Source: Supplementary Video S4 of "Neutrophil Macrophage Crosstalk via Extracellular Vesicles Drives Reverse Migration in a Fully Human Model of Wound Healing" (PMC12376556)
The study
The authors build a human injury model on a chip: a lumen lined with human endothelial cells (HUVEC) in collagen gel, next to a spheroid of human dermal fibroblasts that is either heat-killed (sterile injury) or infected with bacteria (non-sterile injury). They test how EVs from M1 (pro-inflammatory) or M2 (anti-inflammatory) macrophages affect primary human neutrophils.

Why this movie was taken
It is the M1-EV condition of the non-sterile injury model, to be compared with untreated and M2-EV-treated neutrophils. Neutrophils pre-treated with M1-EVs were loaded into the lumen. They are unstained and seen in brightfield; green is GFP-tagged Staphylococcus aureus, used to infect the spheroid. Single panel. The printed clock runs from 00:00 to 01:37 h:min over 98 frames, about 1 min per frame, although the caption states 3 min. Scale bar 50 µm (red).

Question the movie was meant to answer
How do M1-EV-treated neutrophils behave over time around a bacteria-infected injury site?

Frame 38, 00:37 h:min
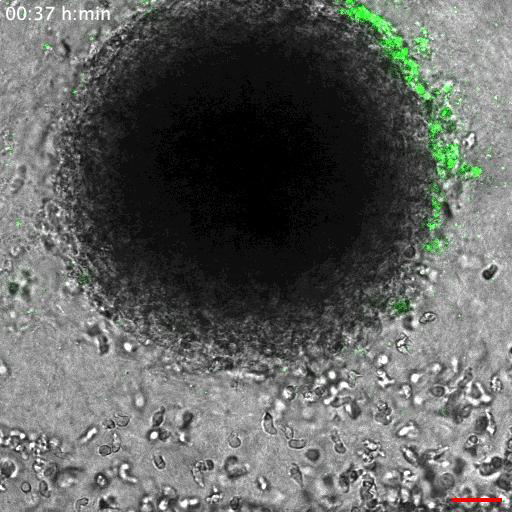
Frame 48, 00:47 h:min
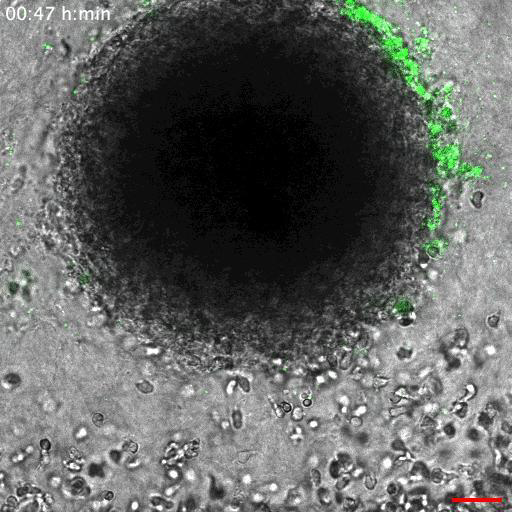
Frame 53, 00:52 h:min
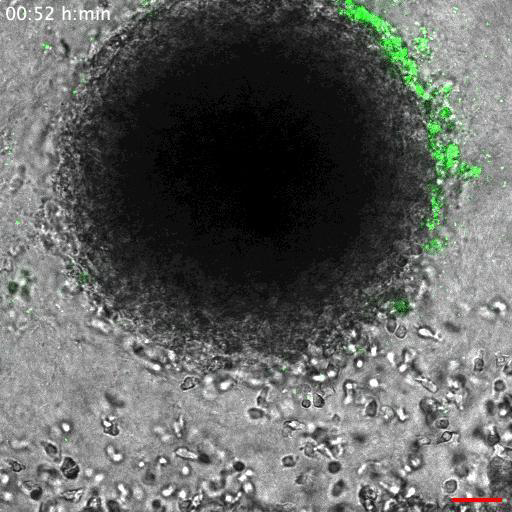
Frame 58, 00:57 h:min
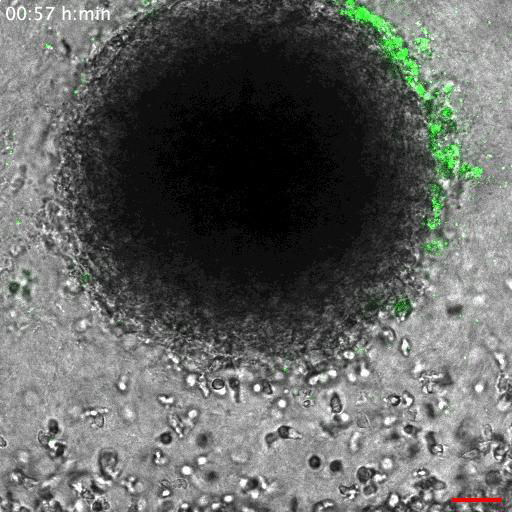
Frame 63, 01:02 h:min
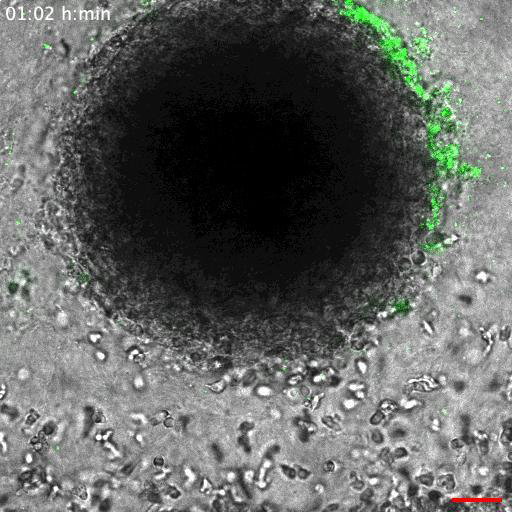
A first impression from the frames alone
Neutrophils accumulate without matching visible bacterial load, and the densest crust stays almost unvisited. Seen: neutrophils fill the gel below the spheroid and the lower rim on both flanks. The thick upper crust gets only a few brief visitors (about frames 54-57 and 80-83), although leading cells reach crust level by about frame 38. Known: S. aureus releases formyl peptides, and some strains secrete CHIPS, which blocks FPR1 and the C5a receptor, so a dense deposit need not be the strongest effective attractant. Inference: distance from the source, fibroblast damage signals, bacteria hidden inside the spheroid, or local suppression by the crust could set the pattern. Geometry is the simplest explanation.

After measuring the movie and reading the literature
Distance, not avoidance, mostly explains the unvisited bacteria
In this one movie few neutrophils reach the densest visible bacteria before filming stops, but that patch is far from where the cells start, and the bacteria-poor side at the same height receives even fewer.

The causal tests (crust facing the lumen, uninfected matched spheroid, mutant strain, receptor blockade) cannot be run here. What follows is one spheroid in one movie.

Neutrophils treated with M1-EVs leave a lumen below the frame and climb towards a fibroblast spheroid whose upper right rim carries GFP-labelled S. aureus. The first reader saw that cells pile up where there is little green and seldom visit the thickest green. That is right. About 84% of right-flank GFP lies above y=180, but moving-cell occupancy in the four upper crust bins is 0.001-0.03 in the last 30 frames, against 0.16-0.34 lower down. Planted cell signals were recovered on the crust 77-98% of the time, so poor visibility does not explain it. I could not see the visit named at frames 54-57; clear ones are at 36-42, 79-83 and 91-98.

The missing comparison is the other flank. With almost no green, it is emptier than the crust flank in 9 of 10 matched angle bins. Arrivals beside the lower crust were still rising when filming stopped (18, 47, 54, then 69 detections). Higher up there is no clean rise.

Would walkers that know nothing of bacteria do the same? I fed a model with the measured density near the lumen. Fitted to the right rim below the crust, with no attraction, it predicts the four held-out crust bins with errors of mixed sign (0.008, 0.019, 0.042, 0.096 against 0.004, 0.028, 0.028, 0.148). Fitted to the left flank, it matches three of four and overpredicts one about 3-fold. Plain diffusion with high D also predicts too many cells at the crust, but too many on the bacteria-poor side as well. No one setting fits both flanks. These results leave room for a small local suppression, and equally for mild attraction: just above the lower end of the crust, 17 of 18 settings predict fewer cells than seen.

What is seen is a gradient of cells with distance, and some cells touching the crust. What is inferred is that distance and time suffice. Suppression by CHIPS or a matrix barrier is untested and not needed. CHIPS acts strongly on C5aR and weakly on FPR. The nearest paper, on exclusion by PNAG, used mutants at 24 h. The authors' design kills outside bacteria with gentamicin and shows GFP within the spheroid, so rim green may not mark the live source.

The right side also began with more cells, so its lead is not proof of attraction. The paper prints stills of this movie and total counts without position; Fig S1E could not be displayed. No other movie is comparable. The observation stands; its interest is low.

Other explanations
1. Suppression or exclusion by the crust (CHIPS, matrix): about 5%. For: one held-out crust bin of 4 is 3-fold short in the left-fitted model, and high-D diffusion overpredicts the crust; CHIPS blocks C5aR strongly, FPR weakly; PNAG excludes neutrophils in vivo. Against: 3 of 4 bins match, some cells reach and touch the crust, and the bacteria-poor side is emptier. Strain genotype not given in passages read.
2. Some attraction to the crust side, added to distance: about 25%, not exclusive. For: right exceeds left in 9 of 10 bins; at 0 to 15 degrees observed 0.148 exceeds 17 of 18 models. At y 120-180 occupancy is 0.021-0.023 within 10 px of GFP versus 0.0003 at 20-40 px. Against: denser start at bottom right, cells entering from the right image edge, rim-hugging possible, early noise in the same bands 0.004-0.005, and velocities at y<200 show no bias (22 and 16 steps; the later set points downward, +3.0±1.9).
3. Visible GFP is not the live signal source: untested, about 30% as a contributor. Fig 1H draws outer bacteria as killed by gentamicin and GFP inside the spheroid (text), whereas this crust lies on the outer rim.
4. Detection artefact: about 3% (planted-cell test).

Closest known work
Nearest: PMC13556241 (opened): PNAG matrix keeps neutrophils from S. aureus clusters in mouse skin. Same: bacteria-dense zone with few neutrophils. Differs: exclusion tested there with mutants and enzymes at 24 h; here under 2 h, some cells touch the crust, and distance is enough.
PMC12376556 (opened): same movie, totals only.
PMC2646901 (opened): CHIPS binds C5aR strongly, FPR weakly; biochemical, no spatial pattern.
PMC12975553 (opened): infection-on-a-chip with endothelium; S. aureus drew the least extravasation of three species; no spatial comparison in passages read.
PMC8435793, PMC11251947 (not opened, search listings only).
Left as new: only a descriptive angular count in one movie; no new mechanism.

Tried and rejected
Crust avoidance as the reading of the gap: not supported. First diffusion run had a false floor of about 0.026 on the empty flank from a noisy start; replaced by a check. Walker model first failed on a rounding error, rerun as a check. Track directions: inconclusive, few steps at the crust. Front position at image edges: too noisy early. Video S5 as replicate: not comparable. Untreated nSI movie: not among the files, only stills in Fig 3A. My first draft said there was no crust deficit at D=60-150; that was too strong, since D=150 overpredicts two of the three upper crust bins, and it is corrected here.

